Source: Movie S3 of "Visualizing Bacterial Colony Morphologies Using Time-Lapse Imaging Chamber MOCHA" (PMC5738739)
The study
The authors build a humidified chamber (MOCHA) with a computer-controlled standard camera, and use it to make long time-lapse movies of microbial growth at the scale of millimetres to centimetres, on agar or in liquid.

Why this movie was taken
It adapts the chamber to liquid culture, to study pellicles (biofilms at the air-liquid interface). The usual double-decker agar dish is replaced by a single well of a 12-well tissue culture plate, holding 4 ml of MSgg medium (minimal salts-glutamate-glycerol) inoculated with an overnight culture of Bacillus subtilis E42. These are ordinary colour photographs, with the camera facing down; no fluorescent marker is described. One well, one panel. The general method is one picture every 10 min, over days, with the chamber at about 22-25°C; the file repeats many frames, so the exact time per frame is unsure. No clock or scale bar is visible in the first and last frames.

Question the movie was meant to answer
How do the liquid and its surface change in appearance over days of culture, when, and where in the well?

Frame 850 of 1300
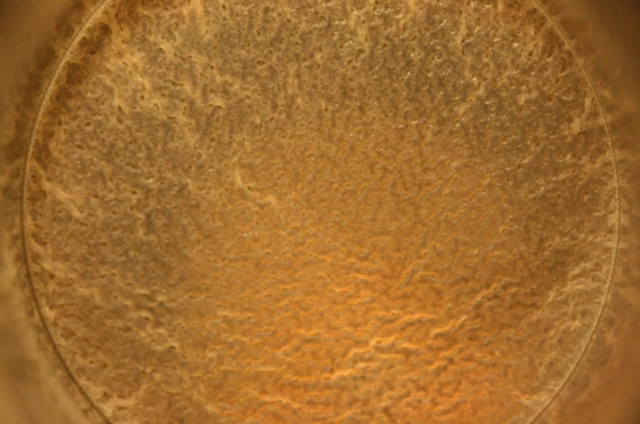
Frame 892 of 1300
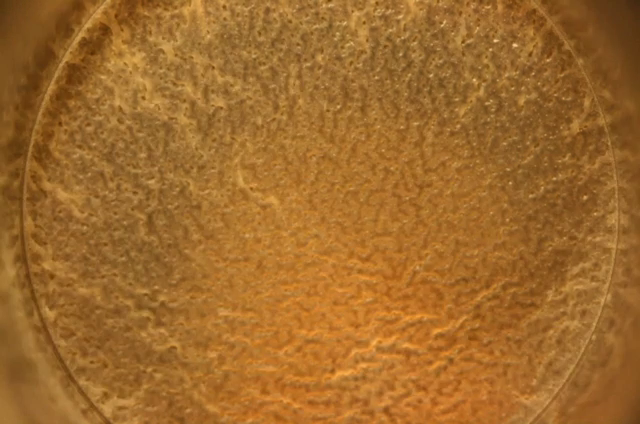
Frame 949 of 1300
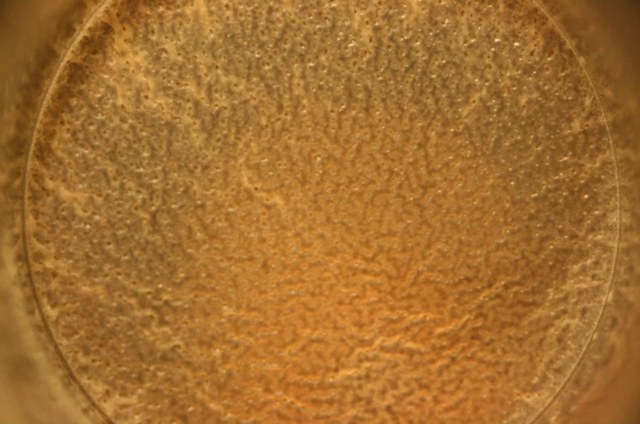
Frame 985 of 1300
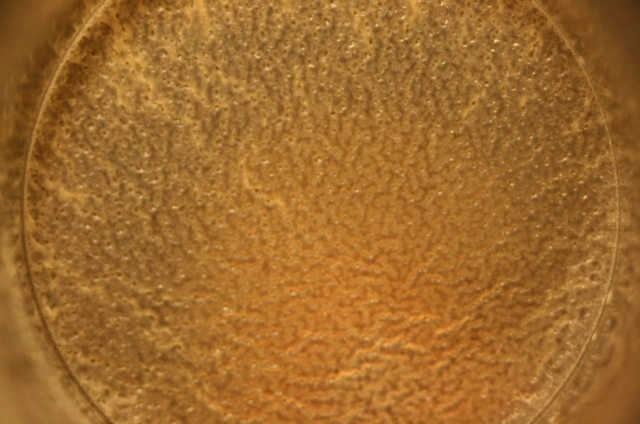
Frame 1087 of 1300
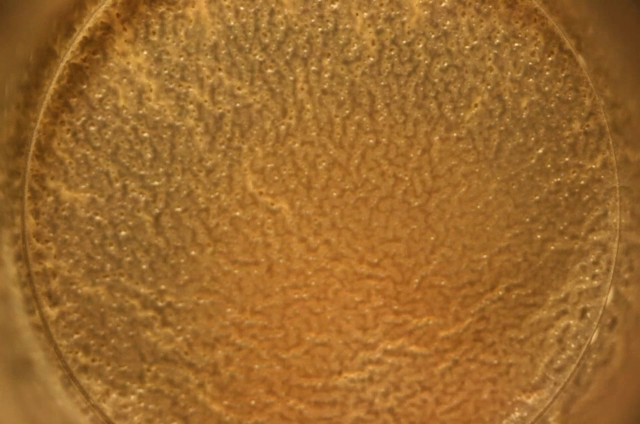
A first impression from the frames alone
A second, finer relief grows in an old pellicle after its growth wrinkles have faded. Seen: relief is lowest near frame 800. Soft dark patches then sharpen and join into a maze of grooves between pale islands, with similar spacing (about 0.45 mm in the notes) across nearly all of the well, and it strengthens to the end without opening gaps. Known: pellicle wrinkles are usually explained by confined growth in a young film, and ageing is expected to weaken or collapse them. Inference: a starved sheet may enter a second instability, for example swelling of a softened matrix, a mismatch between a skin and a soft underlayer, or osmotic water uptake after lysis. Thinning along the grooves remains possible. The background does not predict a second wrinkling phase.

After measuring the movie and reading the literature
Old floating biofilm regrows surface texture after wrinkles fade
In one well, a floating film of Bacillus subtilis lost most of its wrinkle contrast and then slowly gained a fixed maze of dark lines between glossy-looking bumps; in about half of the area tested, the maze partly follows the layout of the old wrinkles, so it is not a wholly independent second pattern.

This rests on one well, without height, thickness, wetness or viability data. The pattern is seen; its cause is untested.

A Bacillus subtilis pellicle wrinkles soon after it forms. The first reader proposed that a second, finer relief appears after those wrinkles fade. The fade and return are real: contrast dipped and then recovered in 26 of 30 windows, and rose late in all 30; the four exceptions lie in the lower part of the well. With the sheet's motion removed, the final pattern's weight climbs from almost nothing at frame 667 to 0.37 at 811 and 0.80 at 1099, as the old pattern's falls to zero. The maze therefore begins near frame 740, beneath fading wrinkles.

It belongs to the pellicle. At frame 901 it matches the final pattern at 0.74-0.87 in sheet coordinates and at most 0.26 in camera coordinates, in five of five boxes. That excludes condensation on a lid. Defocus is unlikely, because glints stay a few pixels wide.

Two parts of the claim fail. The maze is not finer: its spacing peaks at 14-16 pixels in the centre, as did the wrinkles, and shortened only in the top box. Nor is it wholly new. In 16 of 30 windows its layout is linked to the old wrinkles beyond a null made by passing mirrored patterns through the same tracking. Eight of these are purely contrast-reversed, seven show both signs, one is positive; 14 windows show no link. Under a side lamp, shifted shading could produce part of this, so whether ridges became grooves remains open.

Overall shrinkage was not needed. Disc area stayed within 2%, and the maze grew both where the sheet stretched and where it contracted by several per cent. Glints roughly doubled, though not steadily, and sit inside dark rings, suggesting convex bumps. I favour softening and swelling between seams partly set by old folds, at about 40%. Independent buckling, thinning along folds, and changed shading remain. Colour does not help: grooves match wrinkle shadows.

The paper reports no significant change over six days, although Figure 2c's late panels show the texture. The nearest paper opened follows B. subtilis pellicles in similar wells for 65 hours, to weakening and sinking. Others cover swelling-driven colony wrinkles and successive wrinkling in growing Vibrio pellicles. I found no report of wrinkle loss followed by a stable new texture. None of three other movies is a matching replicate.

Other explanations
1. Independent second buckling of a swelling or bilayer sheet (first reader). For: 14 of 30 windows show no tie to old folds; even, nearly isotropic pattern in the centre. Against: 16 of 30 do, and spacing is not finer. About 25% as the main account; untested.
2. Thinning, lysis or sagging along old folds, or thick seams seen dark through a wet surface. For: reversed-only link in 8 of 30 windows. Against: groove/island colour (R 0.84, B 0.68) is almost that of wrinkle shadows at 643 (R 0.84, B 0.66), so absorption is not shown. About 20%; untested.
3. Changed lighting or shading on a persistent layout. For: side lamp; the bottom dims from about 150 to 113; the 7 both-sign windows fit shifted shading. Against: the old pattern's weight reaches zero and a new one grows, with no link in 14 windows. About 15% as the whole account, and it probably contributes.
4. Condensation on lid or glass: excluded for the maze, which moves with the sheet. Fine droplets on the pellicle could explain some glints; not excluded.
5. Focus drift: could soften contrast; reversing a 14 px pattern needs blur wider than the spacing (inference), while glints stay a few px wide. Rim sharpness 16-24.5 without trend, but the rim may lie at another height. Unlikely.
6. Tracking artefact: matched null stays within -0.26 to +0.31; cannot give 0.8-0.97 or -0.67.

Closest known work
Nearest: PMC9005697 (passages opened). Same: B. subtilis pellicles in MSgg, 12-well plates of about 23 mm; yellow-brown colour and loss of stiffness with age. Differs: 65 h only; in wells the aged pellicle breaks down and sinks. What is left as new: an aged pellicle that stays afloat and regains a stable surface texture after its wrinkles fade, described in one well.
PMC12934947 (2026 preprint, passages opened): agar colonies wrinkle when poly-gamma-glutamate swells an EPS-linked gel. Same: swelling as a source of wrinkles. Differs: agar, primary wrinkles, no fade and return.
PMC8157956 (passages opened): V. cholerae pellicles add secondary ridges and finer wrinkles during growth. Same: successive stages. Differs: no flat stage, finer relief.
PMC12141842 (passages opened): B. amyloliquefaciens pellicles at 23 C for 4 days; wrinkles or undulations develop.
PMC13524836 (passages opened): gamma-PGA swelling in starved B. subtilis microfluidic biofilms; plausibility only.
Seen in searches, not opened: PMC7023499, PMC6499031, PMC9561665.

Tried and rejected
Zero-shift correlation suggested no link in outer boxes and a negative one in the centre; a shift-searched test and then a matched cross-fade null showed inheritance in 16 of 30 windows. My earlier broader wording of contrast reversal is narrowed to 8 of 30. Rigid +/-8 px matching was too small for the roughly 19 px central motion; replaced by chained flow. Colour could not separate shading from absorption. Rim sharpness is a weak focus check. S4, S5 and S7 do not match in age or kind. Ten literature searches found no second texture in an aged pellicle.

